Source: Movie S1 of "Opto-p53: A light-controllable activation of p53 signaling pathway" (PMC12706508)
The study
The authors split human p53 into two fragments, each fused to one half of a blue-light-inducible dimerization pair (CRY2 and CIBN), and test in human HCT116 cells what the fragments do in the dark and under blue light. The "actuator" carries the p53 N-terminus (residues 1-97, with the transactivation domain and an S15D phospho-mimetic mutation), CRY2, a nuclear localization signal and the far-red fluorescent protein miRFP703. The "localizer" carries the DNA-binding C-terminal part and CIBN.

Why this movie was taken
It is part of the basic description of each fragment expressed on its own. HCT116 cells transiently express the p53NT actuator, without the localizer. The single grey panel is understood to show the actuator's miRFP703 signal in the nucleus, by spinning-disk confocal microscopy. Blue light was applied repeatedly at 30 min intervals; images were taken every 5 min for 150 min. The printed clock reads hours:minutes. A scale bar is drawn, but its length is not stated for the movie.

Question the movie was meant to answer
How is the actuator distributed within the nucleus, and does its distribution depend on blue light?

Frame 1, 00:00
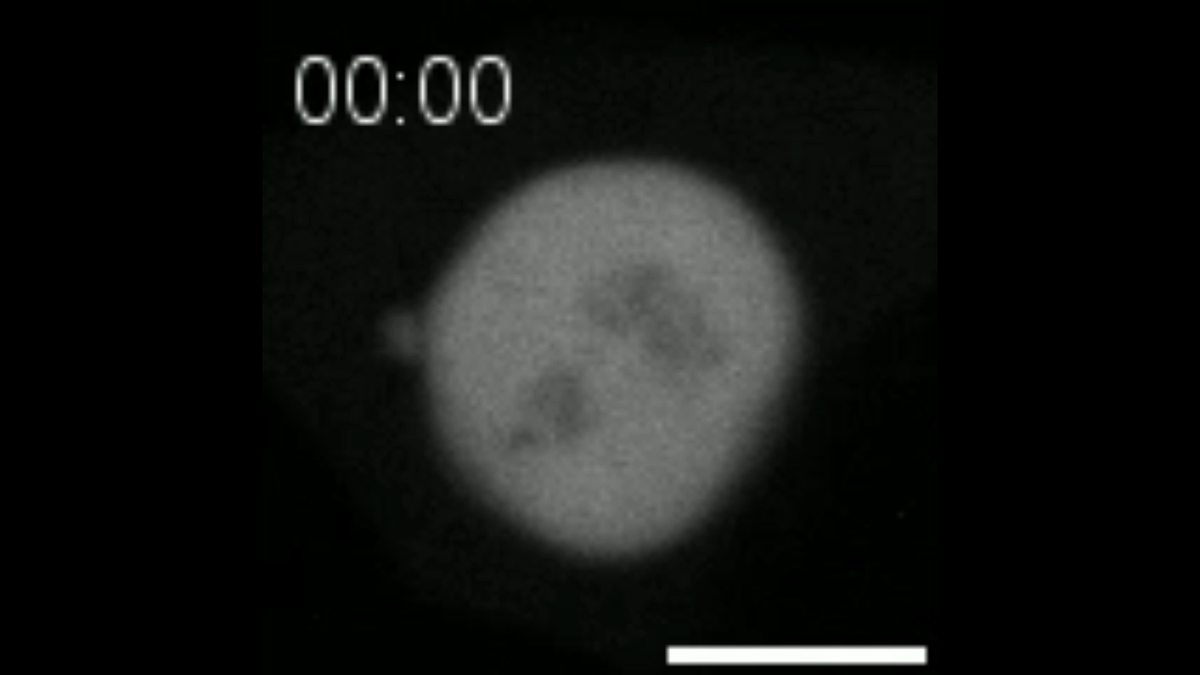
The nucleus of this HCT116 cell holds only half of a split p53. The actuator carries p53's transactivation domain, which in other work recruits coactivators and the transcription machinery, but it lacks the DNA-binding and tetramerization regions that would hold it at target genes. In the complete tool, blue light excites CRY2, which then binds CIBN on the localizer and rejoins the two functions. Here there is no localizer, so the experiment asks what the actuator does alone. That is a real question, because photoexcited CRY2 can also self-associate, and in other cells CRY2 fusions sometimes gather into bright clusters that revert over minutes in the dark.

At the start the actuator is strongly nuclear, with very little miRFP703 signal in the cytoplasm, as expected from its localization signal. It fills the nucleoplasm almost evenly, without bright foci, which suits a soluble protein not concentrated at particular chromatin sites. Two irregular regions hold less of it; these are most likely nucleoli, whose dense contents partly exclude it, though no nucleolar marker confirms this. A small actuator-containing body beside the nucleus may be a nuclear bleb or micronucleus. Whether the first blue pulse has already been given cannot be told from this frame.

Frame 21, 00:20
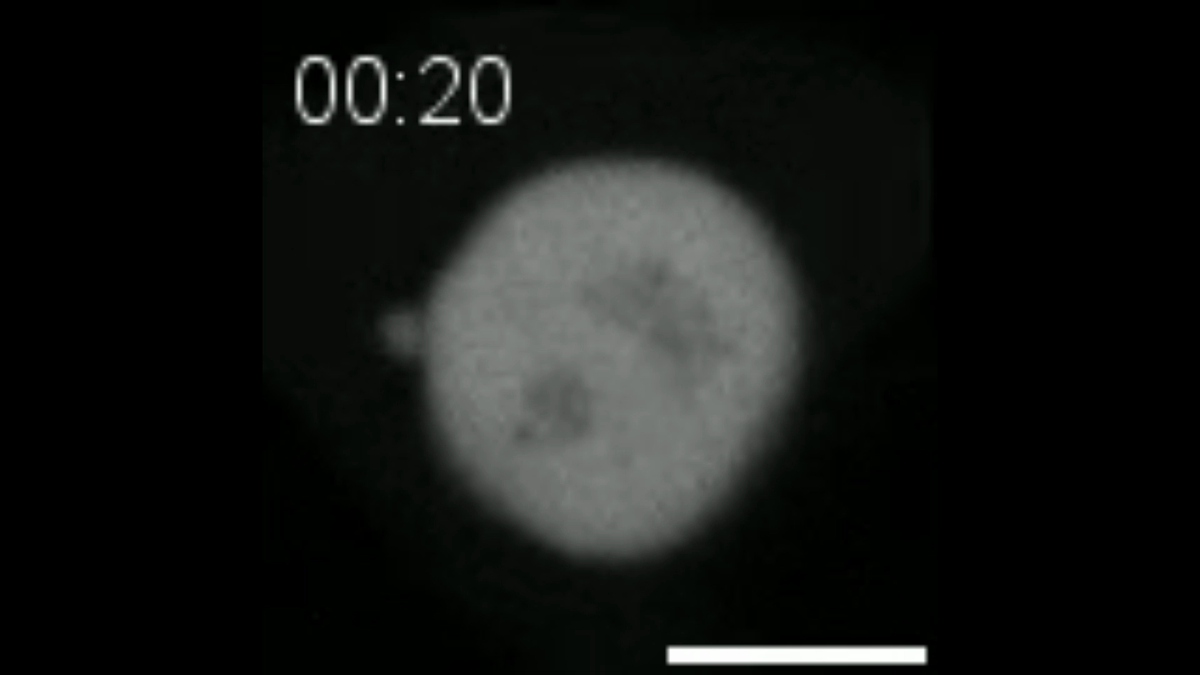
The actuator briefly gathered into small clusters and then dispersed again, all without a localizer to bind. Its signal was even at 00:00. By 00:05 about twenty small foci dotted the nucleoplasm but spared the probable nucleoli, while nearly all the actuator remained diffuse between them. By 00:10 almost every focus had gone, and the actuator has stayed almost uniform to 00:20.

The likeliest cause is a short or weak excitation of CRY2, with excited molecules self-associating into oligomers. No frame so far is marked as blue-lit, however, so whether a scheduled pulse or other light reached the cell is not shown. The quick loss fits CRY2's return to its dark state; in other cells small CRY2 aggregates come apart within 10 min (PMC5601944). The foci could instead be actuator held at sites rich in transcription coactivators, through its p53 part; without a coactivator marker or a CRY2-only control, this cell cannot separate the two. The slightly brighter nucleus and fainter nucleoli afterwards may reflect a small focus shift or continuing expression. Light dependence is still only an inference: foci returning under marked light would support it.

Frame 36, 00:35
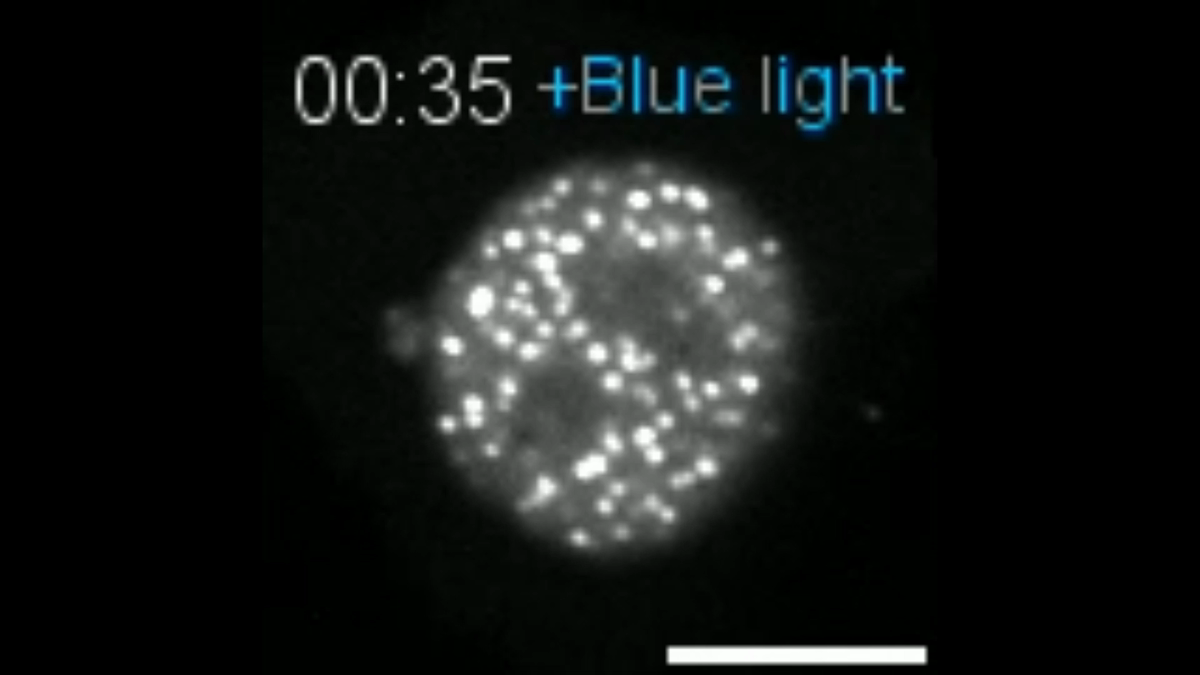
Blue light drives the actuator into clusters, and far more strongly than in the brief episode at 00:05. The actuator stayed evenly dissolved through 00:30. By 00:35, in the first frame marked as blue-lit, some 70 to 80 bright foci fill the nucleoplasm. The diffuse signal between them has fallen by about a fifth while the nucleus as a whole has not dimmed, so existing actuator has been redistributed. Much of it still lies outside visible foci, as dissolved molecules or as oligomers too small to resolve, although blur from the foci also adds to that pool. The onset together with the mark points to light and makes spontaneous clustering unlikely.

With no localizer supplying CIBN, the trigger is most likely photoexcited CRY2 self-associating. Coactivator binding by the p53 part alone would not explain the timing, but oligomers carrying many transactivation domains might still bind coactivators and stabilise foci. The foci largely avoid the two probable nucleoli, yet the faint signal inside these falls too, by over a quarter, so actuator there probably exchanges freely with the nucleoplasm. Some foci are larger or elongated, perhaps merged neighbours, though growth within the 5 min gap was not recorded.

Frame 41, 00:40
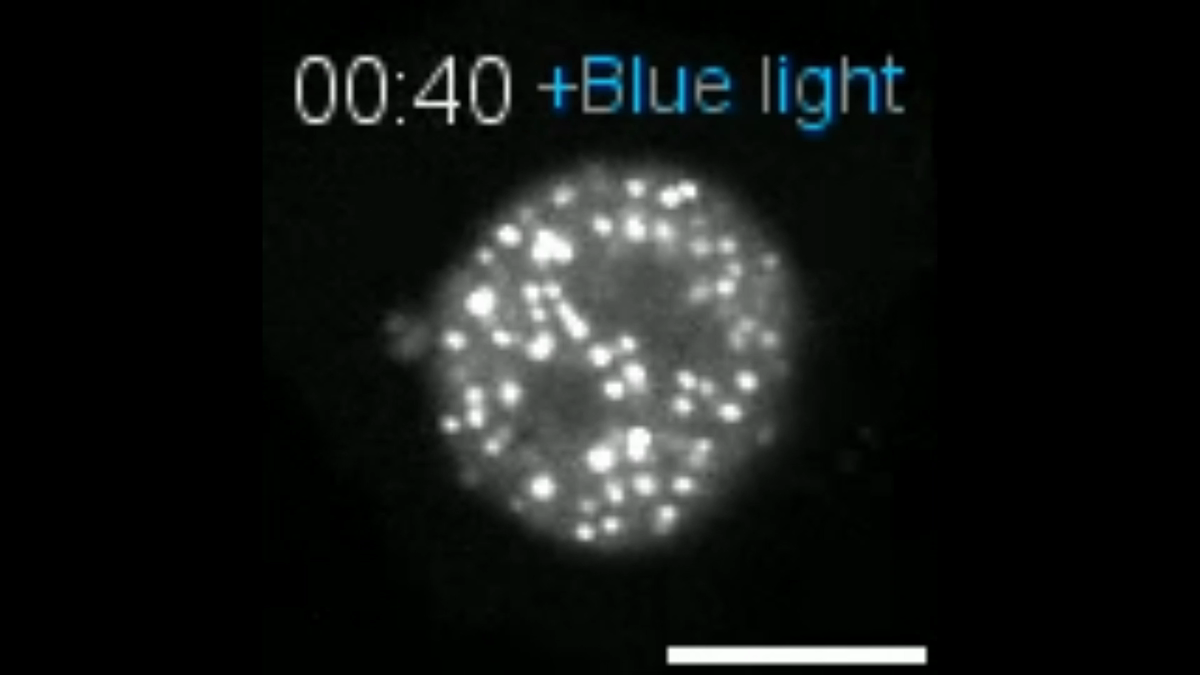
The actuator stays clustered, so this response outlasts the one at 00:05, whose foci had nearly all gone within 5 min. The diffuse pool between foci is still low, suggesting that assembly onto clusters keeps pace with loss. The frame is still marked as blue-lit, so CRY2 is probably being re-excited, which suggests an extended lit period rather than a single brief pulse. Alternatively, larger clusters may simply come apart slowly.

The foci are about as numerous as at 00:35, but several are larger and rounder. Where separate or elongated foci lay beside the probable nucleoli, compact bodies now sit, as expected if neighbours fuse. Fusion itself fell between images, and growth by exchange or movement out of the optical section could look similar. About two thirds of the foci lie close to a previous one, including several near the nuclear edge that barely moved, probably because surrounding chromatin confines them. The probable nucleoli remain clear of foci.

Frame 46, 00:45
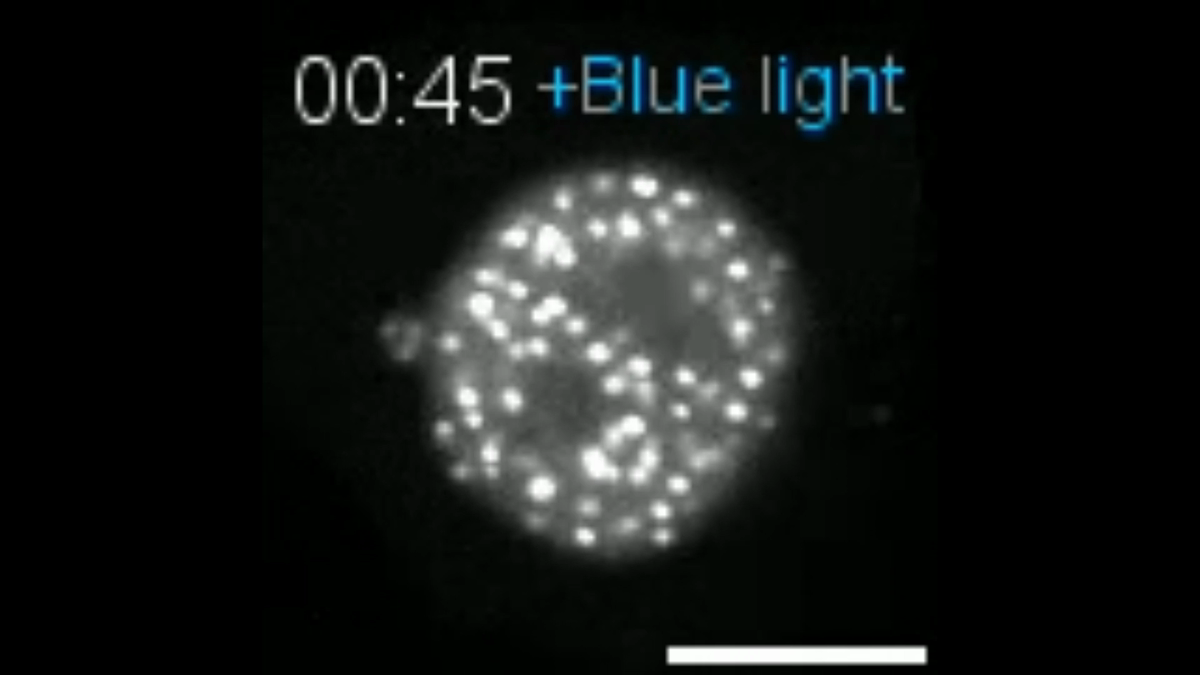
The actuator stays clustered 10 min after the foci appeared, with the pool between them still low, so assembly and loss look roughly balanced while the frame remains marked as blue-lit. This favours continued or repeated CRY2 excitation, though slow disassembly of large clusters could also sustain them.

The clusters are rearranging rather than steadily coarsening, so fusion, which I favoured at 00:40, now explains less. The elongated cluster between the two probable nucleoli has given way to separate, rounder foci. Below the lower nucleolus, where two compact bodies sat, several touching foci now form a broken ring. Clusters that touch without rounding into one suggest slow fusion, perhaps because multivalent CRY2 contacts make them gel-like or chromatin holds them apart. The ring may surround a small region that excludes actuator, but clusters moving through the optical section could also create these patterns. Many other foci have shifted only slightly, consistent with confinement, and the nucleoli remain clear.

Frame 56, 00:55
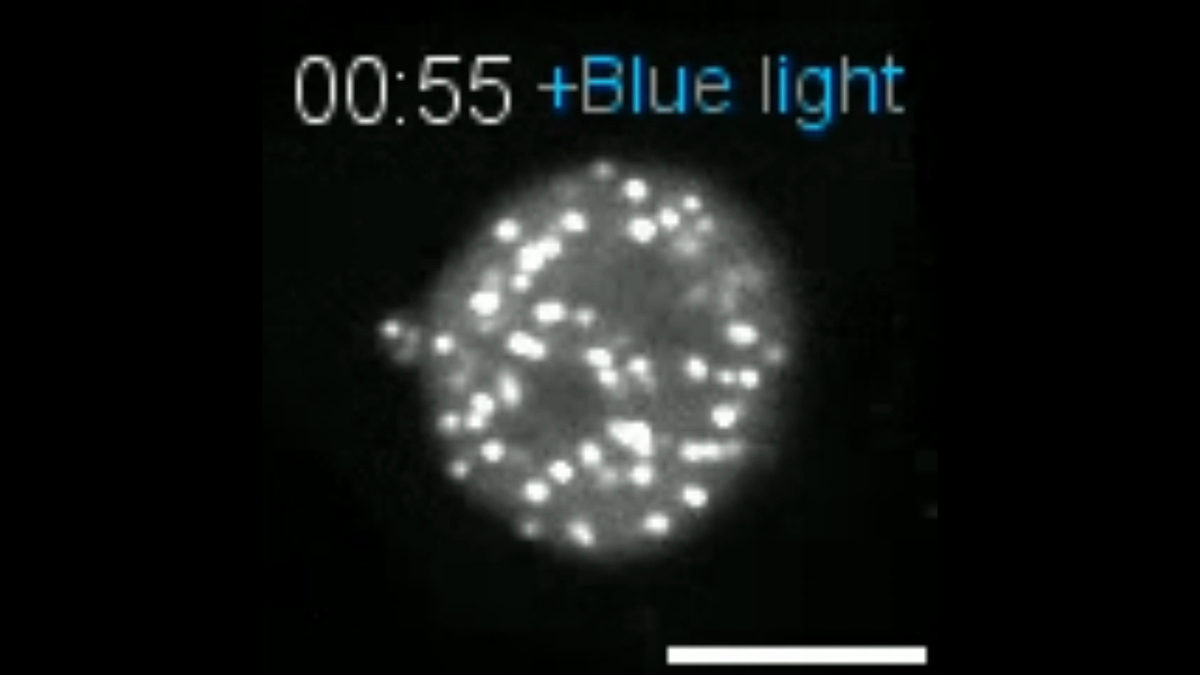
The actuator remains in clusters 20 min after they appeared, and the pool between them is still low. In other work CRY2 reverts within minutes, so this persistence strengthens the case for continued or repeated excitation while the frame is marked as blue-lit, though slow disassembly is not excluded.

The actuator is now in fewer, often larger foci, so I played down coarsening too much at 00:45. The broken ring opened into separate foci by 00:50, arguing against a stable shell; by 00:55 a large irregular cluster sits there. Neighbours probably collided and joined without rounding up, as does a row of touching foci nearer the nuclear edge, which fits sticky, slowly relaxing contacts. Some loss is probably only movement out of the optical section, since the foci beside the upper nucleolus have become hazy.

The small body beside the nucleus gained a bright focus of its own, so the actuator can apparently cluster there too. The probable nucleoli stay free of foci.

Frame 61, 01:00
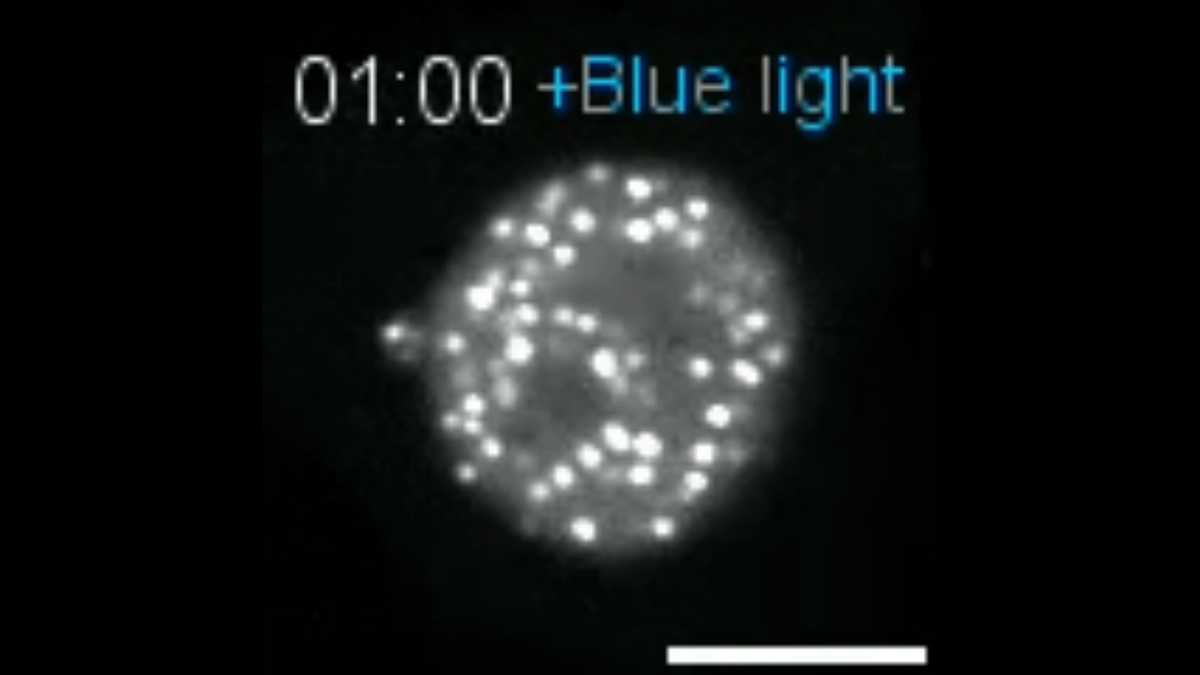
The actuator remains clustered 25 min after the foci appeared, and the pool between them is still low, so gains and losses still look balanced in the frame marked as blue-lit. What changes is how the clusters are arranged.

The large irregular cluster below the lower nucleolus is now two compact foci, and the chain beside the upper nucleolus has separated too. At 00:55 I read these as neighbours that had joined, but at least some were probably only touching, or too close to resolve. Elsewhere, the paired foci between the nucleoli have given way to one larger, round focus, and an elongated cluster nearby is now compact. That would fit fusion and rounding within about 5 min, making the clusters less rigid than I suggested, although rotation or movement through the optical section could look the same.

Most foci near the nuclear edge shifted only slightly, consistent with chromatin confinement, and the probable nucleoli still exclude them.

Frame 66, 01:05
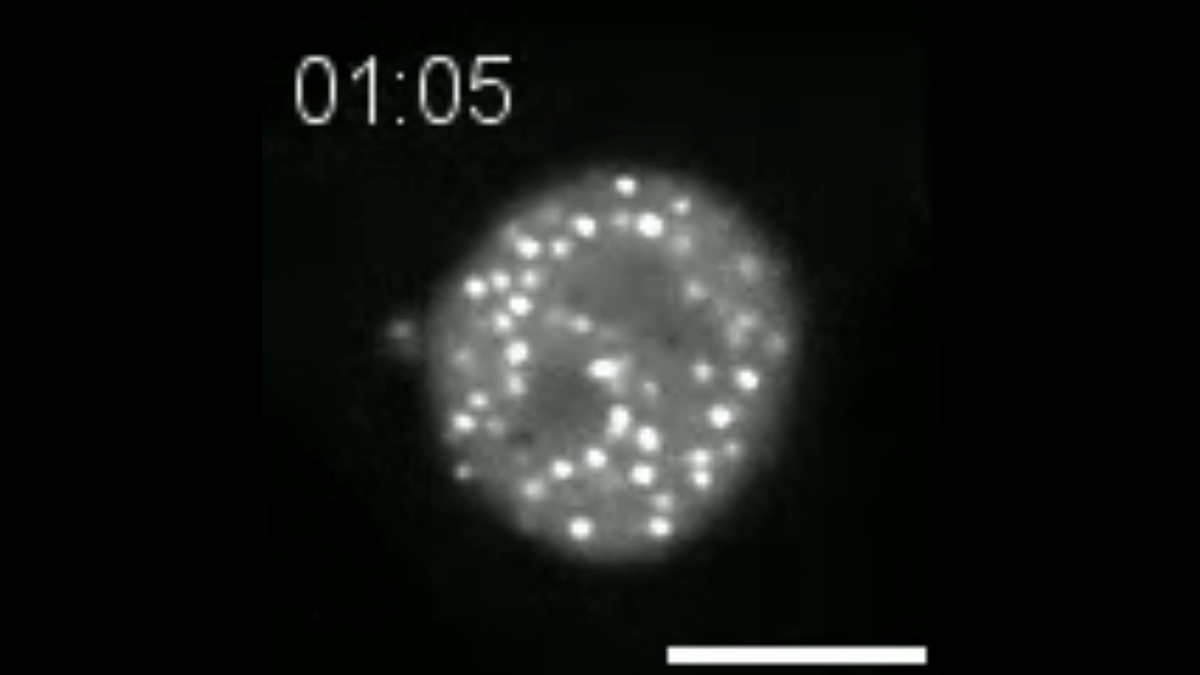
The clusters have begun to release actuator now that the frame is no longer marked as blue-lit. Many foci are smaller or dimmer and the pool between them has risen, so actuator is returning to the nucleoplasm. A focus shift could dim some foci but would not readily explain both changes. The likely cause is CRY2 reverting in the dark: contacts break and are no longer renewed.

Loss is uneven. Large foci near the lower nucleolus remain bright, while the focus in the small body beside the nucleus has faded to a haze and several foci near the nuclear edge are weak. Larger clusters probably take longer to empty, having more contacts and less surface for their volume.

The mark ran from 00:35 to 01:00, so the schedule looks like lit and dark periods of about 30 min. Continued excitation therefore best explains the long persistence, though slow disassembly of the largest clusters may add to it.

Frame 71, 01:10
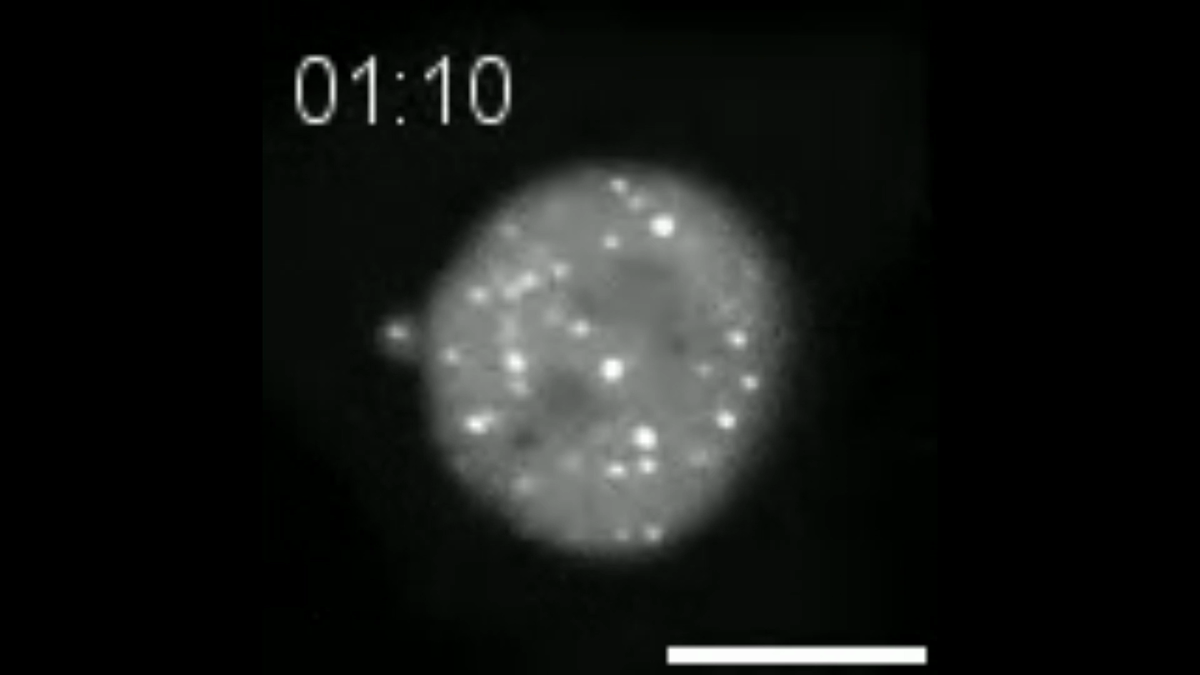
The nucleus is emptying its clusters quickly now that CRY2 is probably reverting without fresh excitation. Roughly half the foci have gone or faded to haze since 01:05 and most survivors are smaller, while the pool between them is clearly brighter. Actuator is therefore being released into the nucleoplasm rather than destroyed.

Cluster size only partly predicts survival. Compact foci persist between the nucleoli, below the lower nucleolus and near the upper one, but several equally bright neighbours around the lower nucleolus have faded or disappeared. Movement out of the optical section may explain some losses, but not the general rise in the diffuse pool. The small body beside the nucleus shows a distinct focus again, so its fading at 01:05 was probably movement or focus, not dissolution.

Clearance is slower than after 00:05, when nearly all foci vanished within 5 min. Probably these larger, longer-lit assemblies need more contacts to break. The nucleoli still hold less actuator.

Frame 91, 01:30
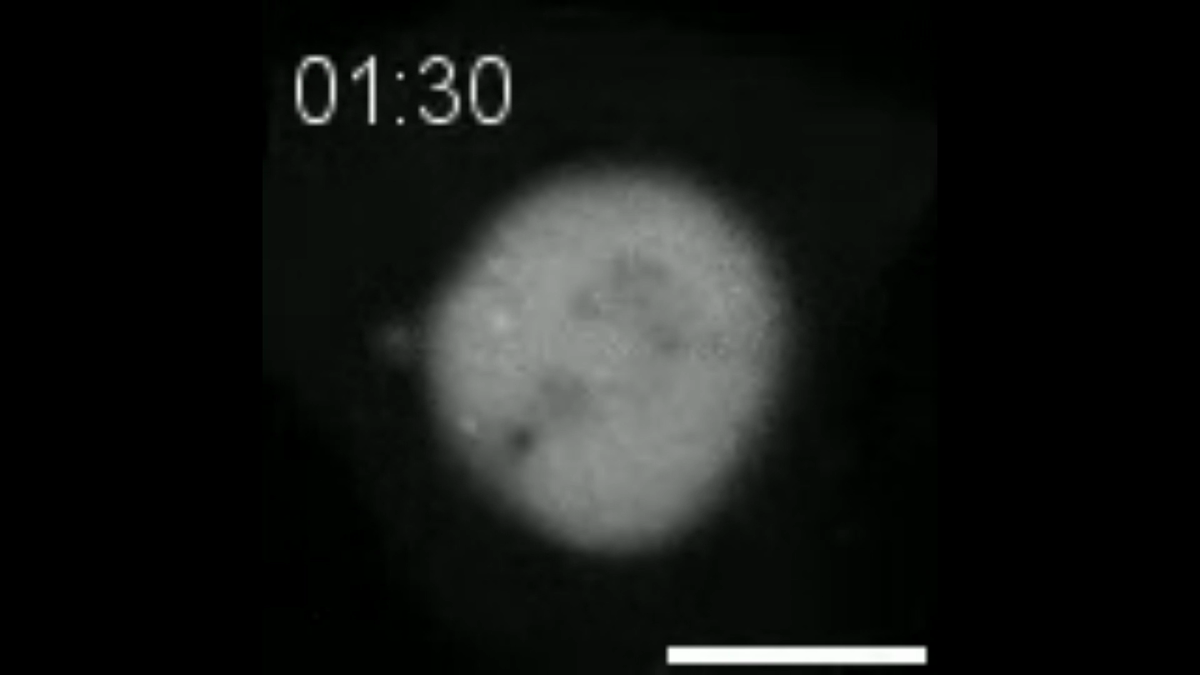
The actuator has almost fully returned to a dissolved state, completing the reversal that began when the blue-light mark disappeared. About a dozen clear foci remained at 01:15, a handful at 01:20 and two at 01:25; by 01:30 only faint traces persist near one side of the nucleus. The pool between them has risen and evened out, so actuator was released and remixed rather than lost. The number of foci halves about every 5 min, close to the recovery from CRY2 clustering in worm neurons, with a time constant of about 6 min (PMC9763335).

Initial size did not decide which foci lasted: the bright focus below the lower nucleolus had gone by 01:20, while a more modest one beside that nucleolus brightened before fading. This weakens my 01:05 idea that larger clusters empty last, although brightening could reflect merging or movement into the optical section.

The return is not exact. The pool is slightly brighter than before clustering, as the whole nucleus is, perhaps from continuing expression. The probable nucleoli still hold less actuator, but the upper one is now hard to tell from its surroundings, which a focus shift could explain. The rearrangement therefore appears reversible within these limits, and renewed foci at the next lit period would test that.

